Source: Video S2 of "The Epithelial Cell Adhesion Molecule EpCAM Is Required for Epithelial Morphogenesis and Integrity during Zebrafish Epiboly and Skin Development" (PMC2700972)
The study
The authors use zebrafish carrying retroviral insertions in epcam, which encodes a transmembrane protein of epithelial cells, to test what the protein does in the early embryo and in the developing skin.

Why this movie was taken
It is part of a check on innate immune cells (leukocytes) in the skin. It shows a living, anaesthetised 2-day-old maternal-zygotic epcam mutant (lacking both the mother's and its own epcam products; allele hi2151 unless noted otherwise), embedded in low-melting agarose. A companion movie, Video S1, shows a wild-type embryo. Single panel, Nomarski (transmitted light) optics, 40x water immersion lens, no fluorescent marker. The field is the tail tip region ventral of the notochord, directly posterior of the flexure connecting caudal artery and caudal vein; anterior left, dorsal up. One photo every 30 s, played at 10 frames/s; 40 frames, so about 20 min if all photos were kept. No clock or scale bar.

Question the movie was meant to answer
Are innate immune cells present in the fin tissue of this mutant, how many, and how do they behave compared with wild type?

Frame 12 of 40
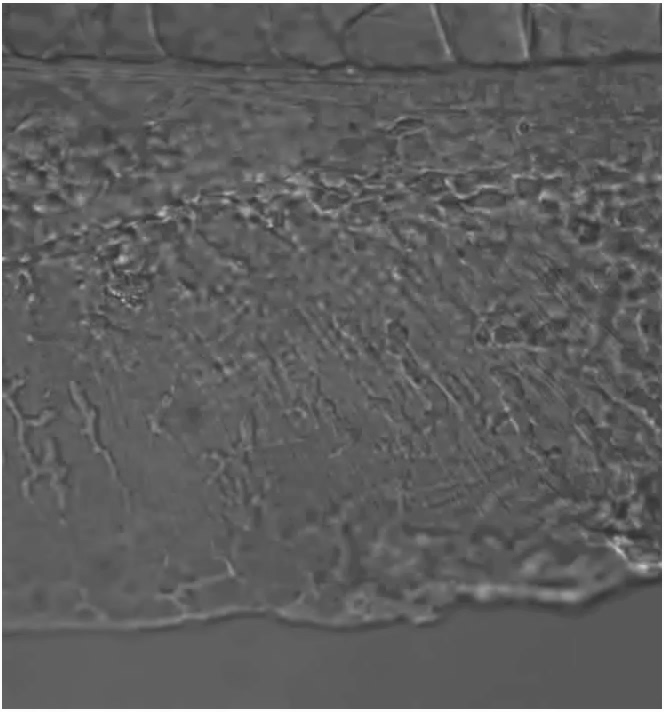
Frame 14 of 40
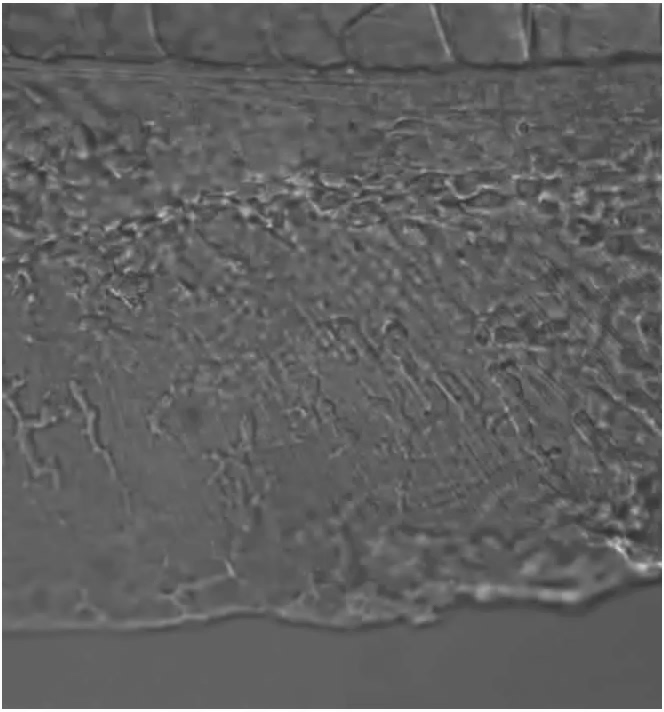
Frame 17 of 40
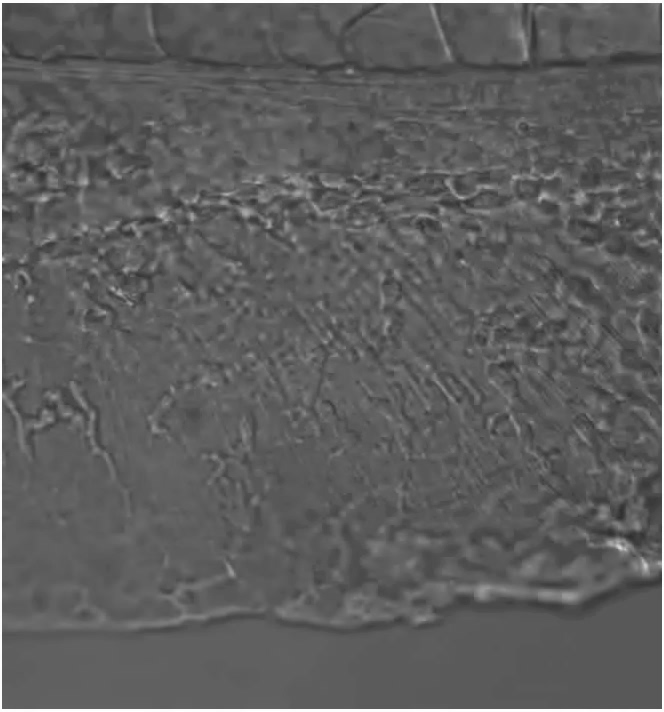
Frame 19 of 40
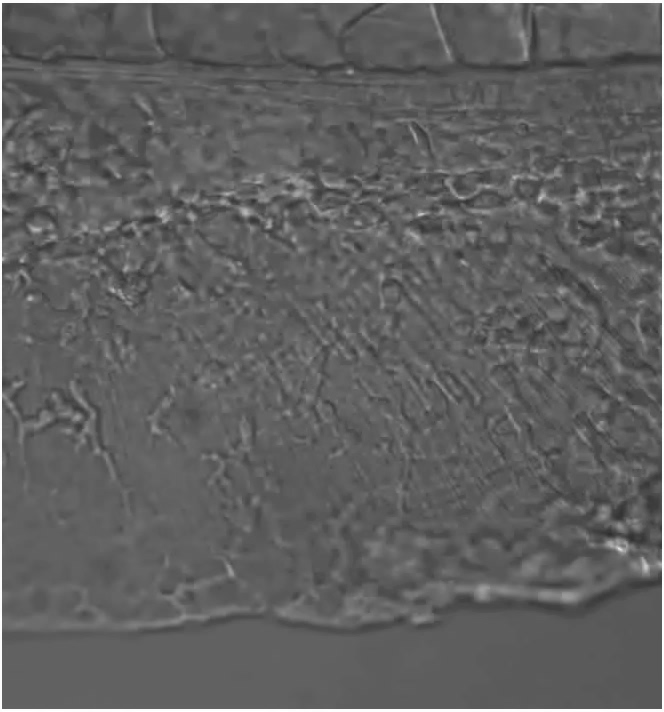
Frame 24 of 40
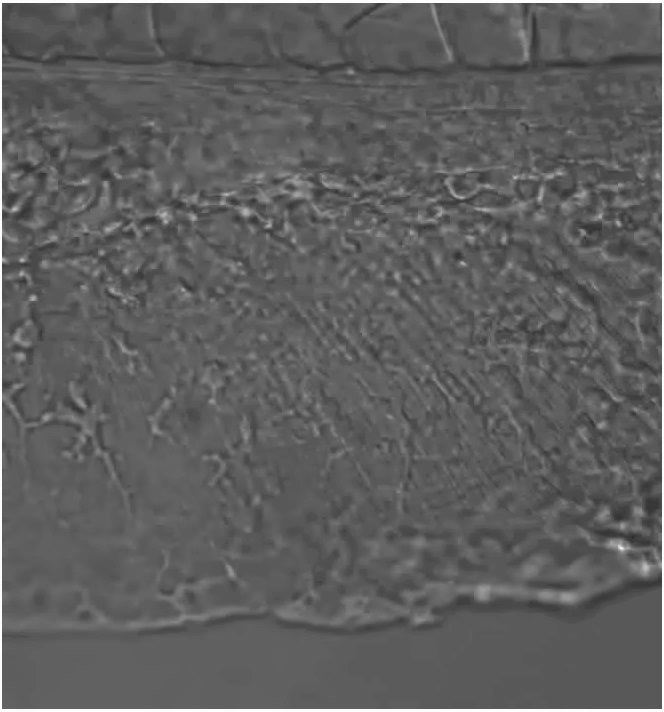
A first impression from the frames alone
Motile cells use stationary branched cells as stepping stones, pouring their bulk from one to the next. Seen: a beaded mass leaves a position between two branched cells, arches across the gap (about frames 14-19), forms a star on the slender cell (23-24) and withdraws its rear arm (by 30). A second mass sends a sideways arm over the same gap and gathers as a column (30-39). A third body slides down a strand in mid-fold and bridges to the next cell. The supporting cells keep their outlines. Inference: leukocytes, probably macrophages or neutrophils, may prefer mesenchymal processes as tracks inside the matrix. The background asks only about number and behaviour and does not mention this substrate choice. Exchange of arms between mesenchymal cells is the main alternative.

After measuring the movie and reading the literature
Roaming immune cells meet branched fin cells
In the fin of one mutant fish embryo, three of five followed wandering cells, probably immune cells, crossed from one stay-put branched cell to another, but measurement shows no general preference for those cells as stepping stones.

The two-day zebrafish fin fold is a thin sheet of matrix between two skin layers. It holds branched mesenchymal cells and stiff collagen fibres, the actinotrichia. In this epcam mutant, other cells wander through it. The reader saw them pass from one branched cell to the next and proposed that they use the branched cells as stepping stones.

What cannot be tested here comes first: there is no marker, one focal plane and no ablation, so identity, touching and cause are inferred. Preference for the branched cells could be tested, and the result went against it.

The sequence itself is real. Of five bodies followed, three bridge between fixed cells. One leaves a place beside a forked cell, arches over a gap in frames 14-20, becomes a star on a slender cell by 23 and withdraws its rear arm by 30. Contrast at its old place drops from 7.5 to 2.9 while gap contrast rises from 6.7 to 12.6 and falls. A second throws an arm over the same gap. A third thickens along a straight strand and bridges to the next cell. The other two do not clearly bridge; one ends as a fan over open matrix. Drift is negligible. Wild-type branched cells hold still and no comparable wanderer appears. The paper calls the extra cells patrolling innate immune cells, and its lcp1 staining shows more leukocytes in mutant skin after bacterial challenge.

Contact is hard to avoid in this space: displaced tracings still gave contact for 77% of components. Comparing moving pixels with shifted or flipped tracings, enrichment was 1.15-fold, p=0.27; the first crossing gave 1.66-fold, p=0.05, in a window chosen after viewing; later frames gave 0.73-fold. Planted stepping-stone movement scored 2.8-fold, and simulated walks with the weakest bias tried were detected in 78% of runs. These are idealised, so a weak preference remains possible. An earlier positive count was contaminated and is withdrawn. The third body's strand runs parallel to nearby fibres and may be collagen, cell process or both, since fin mesenchyme wraps these fibres.

Immune cells moving on other cells is known: frog myeloid cells on ectoderm, lymphocytes on the lymph-node network. The passages and figures examined do not address substrate, and ten searches found no report for fin mesenchyme. What remains is a description in one embryo: probable leukocytes bridging fixed fin cells, three of five, with stepping-stone use about 12% likely.

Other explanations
1. True preference for mesenchymal processes as tracks: about 12%. For: 3 of 5 bodies bridge; 1.66-fold at p=0.05 in one window. Against: no enrichment overall or late, adequate power in simulation, fan body over open matrix.
2. Guidance by actinotrichia (collagen fibres): about 10% as main cue, more likely for the mid-fold body. For: its strand lies at 120-122 degrees, neighbouring fibres at 121-126. Against: bodies 1 and 2 cross the gap sideways. Fin mesenchymal processes hold these fibres, so cell and fibre are not separable here.
3. Exchange of arms between, or migration of, mesenchymal cells: about 5%. For: no marker. Against: body 1 leaves its start completely; wild-type branched cells keep their arms for about 19 min.
4. Overlap in projection, different layer: not excluded; compatible with the best explanation and not with touching.
5. Focus or codec artefact: under 1% (coherent multi-frame movement).

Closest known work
Nearest opened: PMC13661273 (passages): Xenopus embryonic myeloid cells disperse by cell-on-cell migration on moving ectoderm. Same: immune cells on living cells. Differs: frog, ectoderm, perturbations. Left as new: only a description of probable leukocytes bridging fixed mesenchymal cells in zebrafish fin, 3 of 5 bodies, without proof of preference.
PMC2933709 (passages): lymph-node reticular network as a road for lymphocytes, matrix 'stepping stones'. Same idea; other tissue and method.
PMC8115330 (passages): zebrafish macrophages change shape as they migrate through matrix; no fin mesenchyme track in passages read.
PMC5805328 (passages): 60-72 hpf median-fin mesenchyme is elongated and branched; supports identity of fixed cells.
PMC7591588 (passages): mesenchymal pseudopodia encircle actinotrichia.
PMC6413720 (searched): nothing on mesenchymal tracks found.
PMC3556784, PMC12889812 (not opened, abstracts): dendritic cells on stromal scaffolds; neutrophil-epithelial contacts in larval zebrafish.
Ten searches found no paper on leukocytes stepping between fin mesenchymal cells.

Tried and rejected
A first contact count suggested preference (27% of moving area on cells against 16% by chance, p=0.02; 90% of components in contact against 77%, p=0.03). Rejected: residual outlines of the fixed cells were flagged as moving. With lag images the effect vanishes. Note that chance alone gives 77% contact. The mutant/wild-type temporal SD comparison (20% against 1.3% of pixels above 5) is support only, as it includes focus change. 'Fork left' correlation discarded. No speed in um: no scale bar.

